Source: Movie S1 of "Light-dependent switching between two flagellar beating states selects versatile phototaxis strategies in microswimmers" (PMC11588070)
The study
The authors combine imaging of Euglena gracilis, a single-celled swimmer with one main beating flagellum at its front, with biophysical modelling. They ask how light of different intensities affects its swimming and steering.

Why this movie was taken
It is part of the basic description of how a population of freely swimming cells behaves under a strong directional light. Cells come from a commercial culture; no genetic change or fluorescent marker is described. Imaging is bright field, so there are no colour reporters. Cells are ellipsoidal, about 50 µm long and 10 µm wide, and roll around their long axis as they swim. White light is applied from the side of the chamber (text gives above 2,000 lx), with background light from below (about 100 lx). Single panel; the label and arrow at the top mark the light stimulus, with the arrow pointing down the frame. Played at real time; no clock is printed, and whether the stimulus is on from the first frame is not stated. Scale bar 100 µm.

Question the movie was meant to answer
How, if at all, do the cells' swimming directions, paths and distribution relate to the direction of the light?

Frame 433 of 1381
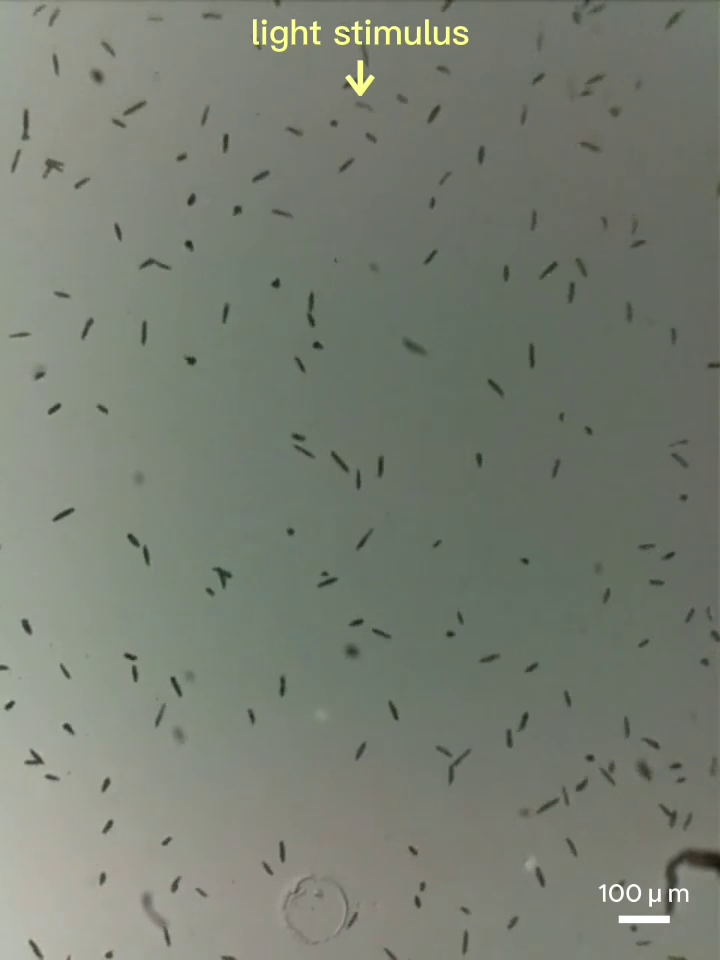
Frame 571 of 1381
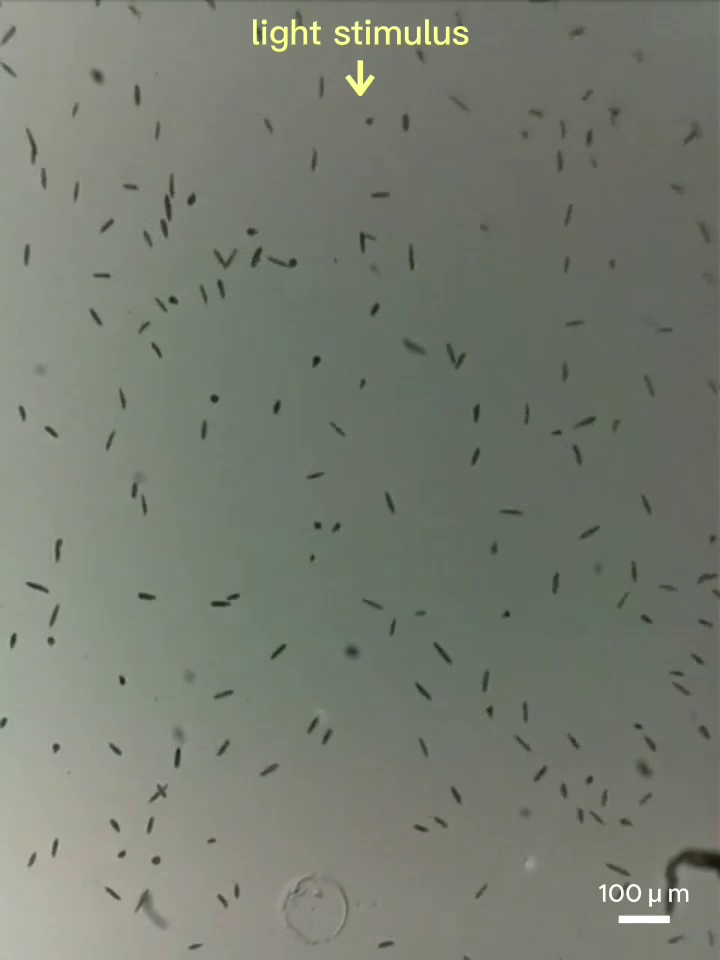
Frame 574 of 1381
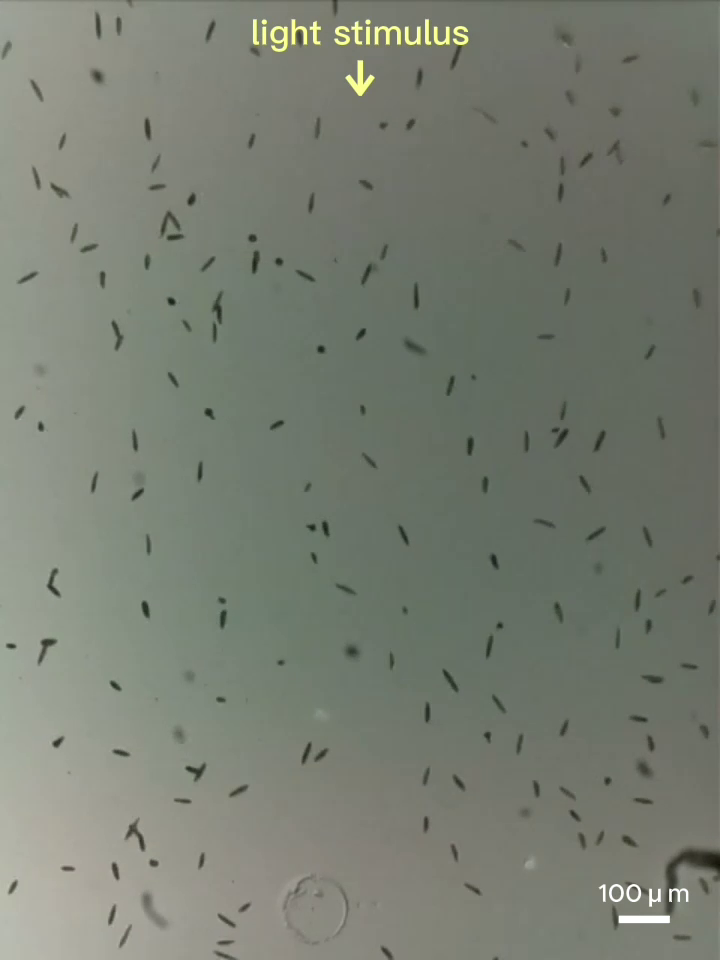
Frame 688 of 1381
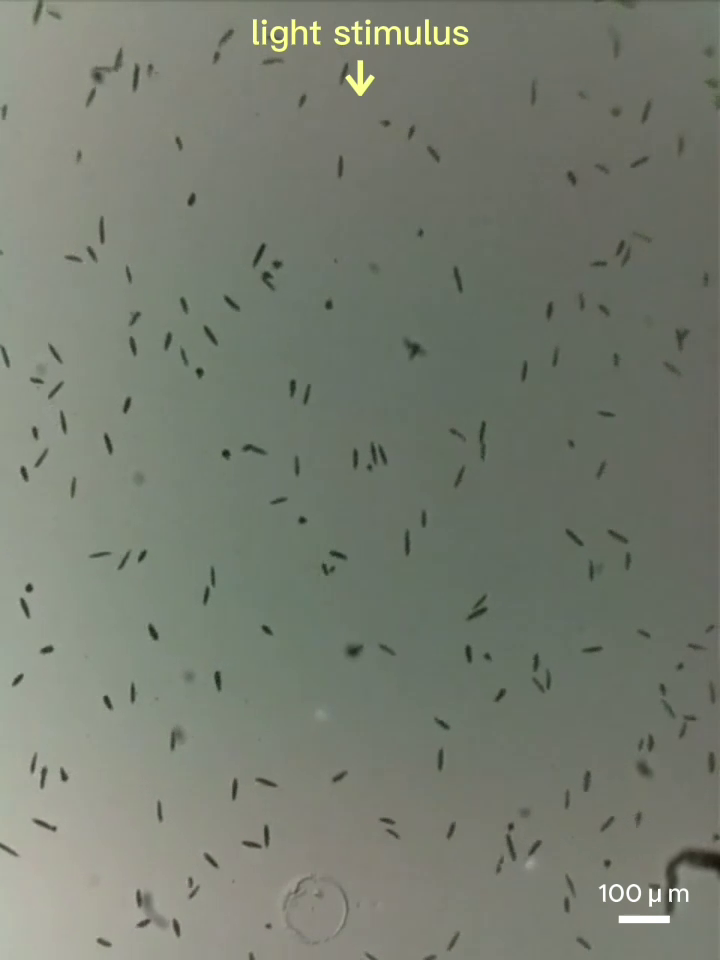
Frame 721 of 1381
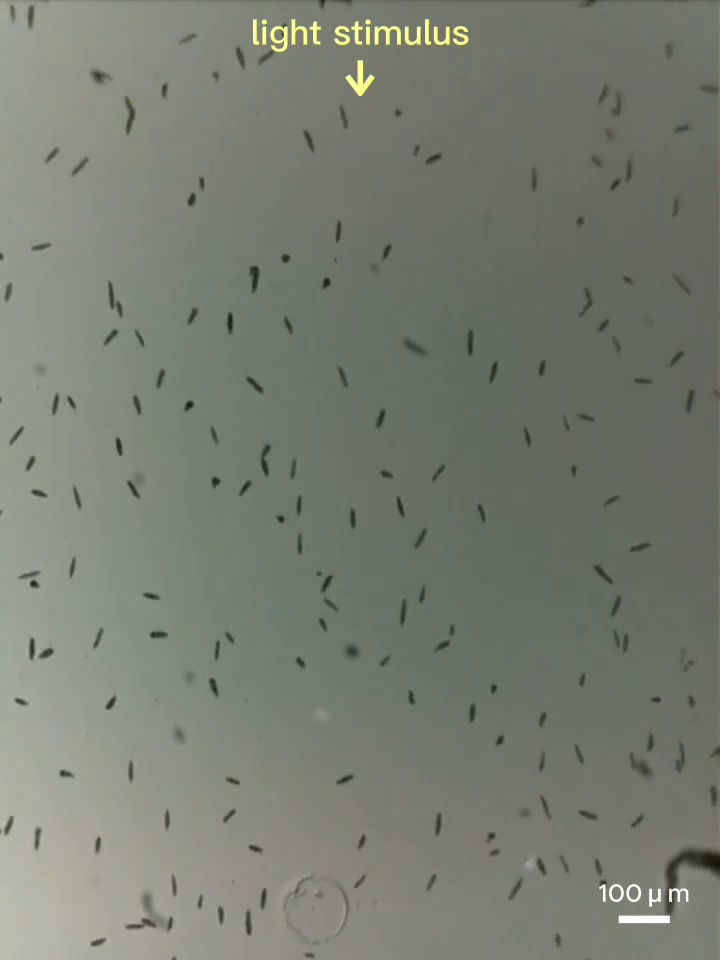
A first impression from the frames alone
Turning gives way to running while the light stays on. The share of tracked cells making little headway falls from well over a third to under a quarter, and the recovered runs go overwhelmingly away from the light. The frames show no return to pre-light appearance. Either the turning state adapts, or it works as a search that ends when a cell faces away and shading pulses fade. The second would make in-place turning part of steering rather than a separate alarm response.

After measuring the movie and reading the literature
Light-startled Euglena stop spinning, then swim away
In one movie, many Euglena turned on the spot within seconds of a strong side light coming on, then over about ten seconds, with the light still on, many resumed swimming, more often when they happened to point away from the light.

When the side light steps on at frames 49-52 (a scattering speck lights up and then stays constant), Euglena begin switching into turning on the spot at about ten cells per second, against about one before. Turners pile up: the share of windows with almost no headway climbs from 9% to 40% by frames 230-290, about 6-8 s after onset, and falls to about 13% by 520-688 under constant light. The first reader's effect is real, but most of it precedes frame 433. An unmarked splice at 571-574 lies inside the quoted interval; only about half a second is missing and nothing jumps. Turners themselves recover: 31 of 62 cells turning at frame 290 were seen running within 6 s, 9 were still turning and 22 were lost by the tracker. Turners per frame fell from about 62 to 22 in all parts of the field.

Adaptation or search? Cause cannot be settled: one movie, no light reversal, no flagella visible. The counts favour some of each. Entry continued throughout; what changed was leaving, with the exit rate per turner at 0.12-0.17 per second during 121-290 and 0.31 or more afterwards. That is relaxation in time. But from frame 290 leaving also depended on heading: 41 exits in 563 turner-frames facing away against 33 in 1713 otherwise (134 tracks; ratio 3.8, interval 2.5-5.9). The same test run backward on entries gave 0.9, and simulated cells that leave blind to heading and steer afterwards gave 0.8-1.4. Movie S3 shows one cell turning from facing the light to facing away and then swimming.

Against this: the link is unclear in the first eight seconds (ratios 2.0 and 1.5, both intervals including 1) and weakens late (1.6). Heading a third of a second before exit points toward the light rather than away, as expected of fast rotation but not proof of it. Whether adaptation frees away-facing cells selectively is borderline (interaction 1.03-4.87). Against matched runners, turners ended better aligned in each period, but with only 40 turns, overlapping intervals and 5 exits toward the light.

The source paper already holds the core: step-up turning, return to swimming in held cells under constant light (Fig. S11b), a fast-on, slow-off model (Fig. 8B) and turning beats as steering. Its free-swimming figures (2A-B, S7a, S8) give neither this time course nor exits by heading. PMC5325543 saw rotation last a whole 32 s pulse. This is a useful free-swimming case of a known process with one modest open question.

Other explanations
1. Clock-only adaptation with steering just after exit: about 18%. For: exits rise for other headings too by 574-900 (0.15 to 0.30/s, ratio CI 1.25-3.49); no clear heading link in the first 8 s; pipette-held cells adapt without reorienting (Fig. S11b). Against: heading-blind simulation (0.81-1.43) and reversed-time control (0.86) do not give 3.78. The simulation is flat, two-state and simple.
2. Search only, no adaptation: about 8%. Against: exit for the same away heading rose 2.8-fold (CI 1.58-5.67) under constant light. For: the rise is mostly in away headings. Exit rate falls, not rises, with time already spent turning, so no per-cell clock was seen; mixed cells could cause this.
3. Incoming runners replace turners: about 2%. About half of tracked turners resume and turner numbers fall everywhere; inflow may add to the early clearing at the top; about a third of tracks are lost.
4. Fading light: <1%.
5. Splice or tracking artefact as the cause of recovery: <1%.
6. End-on cells counted as turners: minor; short outlines are 0.18-0.32 throughout without a matching peak.

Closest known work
Nearest, PMC11588070 (opened, source): step-up turning, recovery under constant light in pipette-held cells, turning beats as steering. Left as new: the rise and fall in freely swimming cells, faster here (about 10 s) than the stated 1-3 min, and exit rate by heading.
PMC5325543 (opened by passages): blue pulses cause on-site rotation within 2 s that lasts the 32 s pulse and ends at light-off; over about 3 h cells shift to run-and-tumble or straight swimming; suggests back-switching within seconds to tens of seconds in such cells. Same: rotation and back-switching. Differs: no directional analysis, adaptation over hours.
PMC9986316, PMC5199022, PMC5471259: openings only in search results, not opened. Tsang 2018 (Nature Physics; polygons, localized spinning), cited by the source, was not found in the search and not read, so prior reporting there cannot be excluded.

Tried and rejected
Fading light: constant speck. Splice as cause: about 0.5 s missing, no jump. Incoming runners only. Down-frame drift faking away exits: turner drift 1-3 um/s up to frame 571, 6 um/s later. Detector blur or post-exit steering as source of the heading link: reversed-time and simulated controls. Dropped from the first version: the claim that turning reorients cells even in the first eight seconds; '0 of 23 toward' came from a loose rule, the stricter one leaves n=9 (3 away, 0 toward), and later 5 of 31 left toward the light. Per-cell elapsed-time clock: not seen. First tracking pass broke turner tracks and was redone. Time to splice control: continuous stretches matched less sharply (22-37% at 1 s, no usable peak at 3 s), so the method only works for short gaps.

